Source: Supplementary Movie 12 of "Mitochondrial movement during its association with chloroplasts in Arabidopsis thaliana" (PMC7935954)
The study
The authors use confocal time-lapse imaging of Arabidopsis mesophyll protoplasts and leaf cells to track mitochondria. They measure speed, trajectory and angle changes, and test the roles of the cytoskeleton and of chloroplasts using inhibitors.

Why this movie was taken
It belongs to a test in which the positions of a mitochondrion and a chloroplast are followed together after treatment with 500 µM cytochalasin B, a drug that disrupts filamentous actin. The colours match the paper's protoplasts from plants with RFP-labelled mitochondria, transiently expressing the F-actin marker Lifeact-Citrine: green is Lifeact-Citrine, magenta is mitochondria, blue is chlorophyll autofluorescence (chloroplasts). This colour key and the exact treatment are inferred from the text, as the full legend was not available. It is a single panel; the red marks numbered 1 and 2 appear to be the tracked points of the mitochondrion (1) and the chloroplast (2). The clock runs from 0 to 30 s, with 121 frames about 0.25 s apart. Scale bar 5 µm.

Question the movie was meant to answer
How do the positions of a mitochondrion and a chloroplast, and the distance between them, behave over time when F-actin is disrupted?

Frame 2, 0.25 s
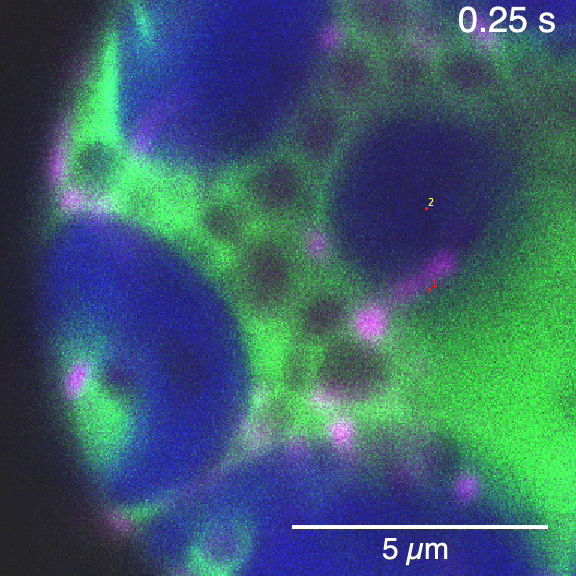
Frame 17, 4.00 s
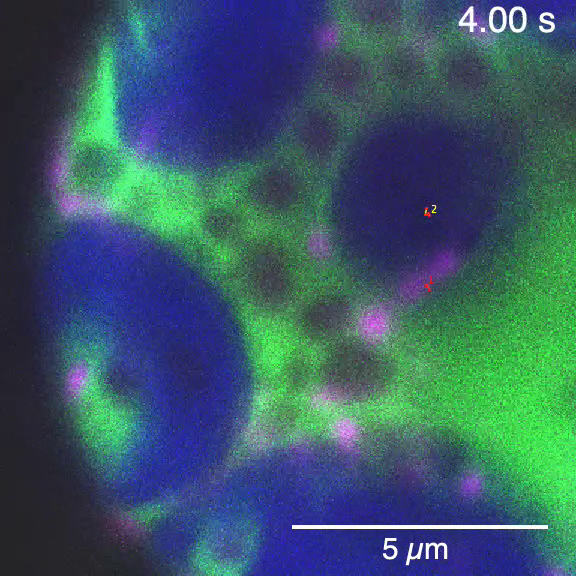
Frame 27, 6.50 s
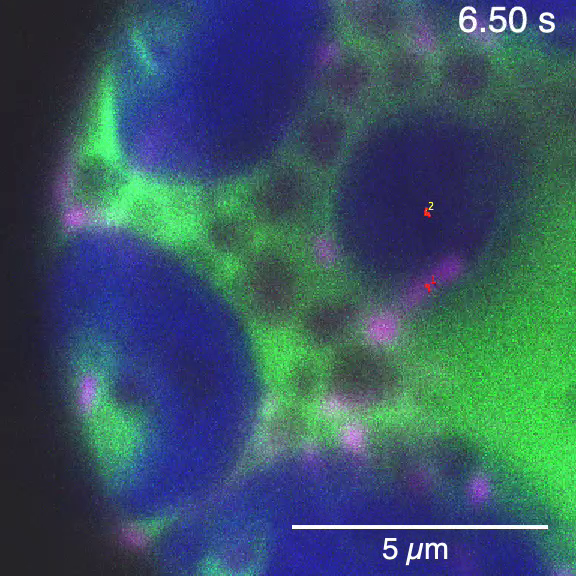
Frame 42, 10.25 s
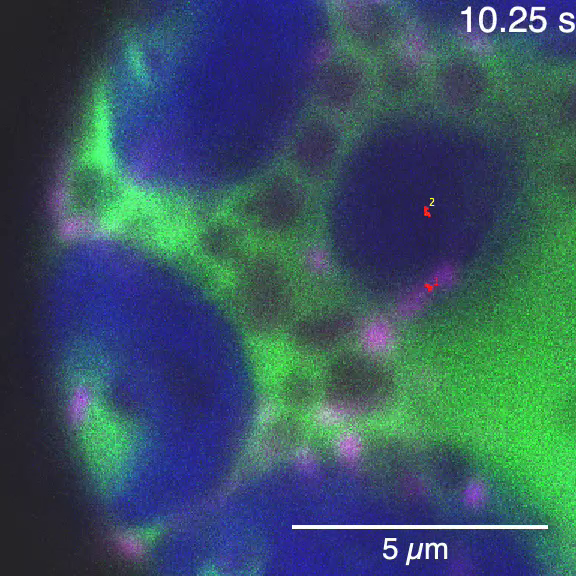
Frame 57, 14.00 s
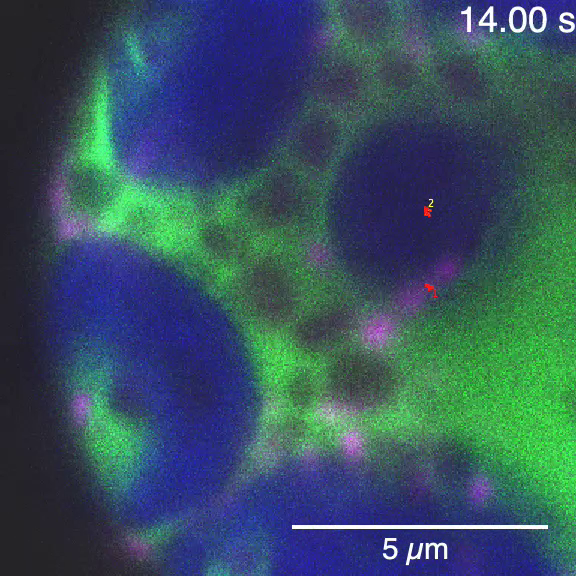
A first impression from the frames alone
The roughly 1° rocking is the size expected for rotational Brownian motion of a free protoplast. The notes attribute the rocking to nudging or settling. After 0.25 s the shared turns are about 1–1.5° per 3–4 s, irregular in direction, with slides of 0.1–0.2 µm. As an order-of-magnitude estimate, the Stokes-Einstein relation for a free sphere of assumed 15 µm radius in water-like medium predicts an rms turn of about 1° in 3.75 s and about 3° in 30 s, and slides of a few tenths of a µm, less near a surface. Heat alone may therefore explain the stop-and-go reversals, with no motor, flow or relaxation needed. The cell radius is not visible, so this is a hypothesis. If correct, it gives a known noise floor for organelle tracking in unattached protoplasts.

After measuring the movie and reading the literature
Heat alone may turn this one loose protoplast
In one of five leaf protoplasts measured, most of the visible cell contents turn together in small random steps of about the size heat would give a free cell of 13–15 µm radius, but the cell slides far less than a free cell should, so the cause is not proved.

The thermal cause is untested here: true cell radius, viscosity, cells of other sizes, an embedded control and neighbouring debris are all unavailable. The repeat test went against generality: the motion occurs in 1 of 5 protoplasts measured.

What is seen is solid. In this actin-disrupted protoplast most of the visible contents turn together. Rigid registration of frames 2–121 gives 1.11° rms per 3.75 s and a net turn of -4.4°. Green and blue channels agree at r = 0.998 and imposed turns are recovered; 5 of 7 patches follow rigid motion to about 0.03 µm, while the top and bottom chloroplasts fit less well. The first reader's observation is confirmed. The jump after frame 1 is false: frame 1 copies frame 51, down to its pixel noise.

Heat is a plausible cause of the turning. Mean squared angle grows with exponent 0.94 up to 5 s, and steps are consistent with independent Gaussian draws. The coefficient, 5–6e-5 rad²/s, fits a sphere of about 12.5–15 µm radius in water-like medium. Three things count against it. The measured section radius, near 11 µm and poorly constrained, would predict about twice the rate if it were the true radius. Mean squared angle at 20 s is about twice linear, though from few independent samples. And sliding is 10–50 times slower than for a free sphere, unequal in x and y, and coupled to rotation about an off-centre pivot. A cell resting on glass could keep vertical-axis spin while sliding is slowed, as that axis is unquenched for synthetic spheres near a wall. Loose attachment with outside shaking remains open. I put thermal spin at about 45%.

Other protoplasts barely turn: mean squared turn near 4 s is 0.0009 deg² (fixed), 0.0016 (cytochalasin), 0.018 (oryzalin) and 0.24 (Movie 8), against 1.24 here. They are probably pinned (inference). The rocking is not a general noise floor.

The authors noticed whole-cell motion, telling reviewers that chloroplasts moved with mitochondria "in accordance with protoplast", but the passages read neither measure nor explain rotation. Supplementary Fig. 16 reads stable mitochondrion-chloroplast distance as tight interaction. In this one cell, near-rigid rotation would keep most nearby pairs at constant distance, so the test separates tethered from merely nearby pairs poorly. That is inferred from patch residuals, not from measured pair distances, covers 1 of the 3 protoplasts plotted, and leaves their co-isolation evidence untouched.

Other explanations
1. A loosely attached cell shaken by external flow or an unseen neighbour or debris (about 33%). For: slow, anisotropic sliding and off-centre pivot, excess turn at 20 s. Against: no clear persistence in steps; thermal magnitude. Untested: no second cell or debris is in view.

2. Active intracellular forces, from microtubules or residual actomyosin (about 10%). For: linear MSAD does not exclude it. Against: contents move nearly rigidly, and turning the whole cell needs an outside contact; a cytochalasin cell and the fixed cell are both still, so stillness there reflects attachment and does not test activity.

3. Slow relaxation or settling (about 10%). For: net -4.4° and the excess at 20 s. Against: diffusion alone gives this net turn with p = 0.20.

4. Stage, scan or codec artefact (about 2%). Stage drift cannot rotate the field; channels agree and imposed turns are recovered. Only the frame-1 jump is an artefact.

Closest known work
Nearest opened: PMC7935954, the source: same cell, whole-protoplast motion noted, rotation not measured and cause not given.

Nearest in physics: PMC4686856 (opened in passages): un-fuelled Janus spheres show Brownian rotation with linear MSAD, and near-wall geometry leaves one spin axis unquenched. Synthetic, not cells.

PMC9118701 (opened in passages): tobacco protoplasts held in agarose for tracking; no thermal rotation found in those passages.

Not opened, abstracts only: PMC6427369 and PMC4753417 (rotational Brownian motion of microparticles); PMC3236752 (magnetically driven rotation of suspended cells).

Left as new: only the measured angular diffusion of one living protoplast and what it means for the paper's distance test. Eight title-and-abstract searches found no such measurement, which is weak evidence of absence.

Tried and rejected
Including frame 1: rejected as a copy of frame 51.
A first patch-wise run returned no output, redone at half resolution.
Circle-fit radius as a decisive test: rejected, half arcs give 13.7–18.7 µm against 10.9 µm.
A pure free sphere: rejected, sliding is 10–50 times too slow.
A noise floor for protoplasts in general: rejected, 0 of 4 others turn this way.
Not run: direct distances of tethered against untethered pairs; the point rests on patch residuals.

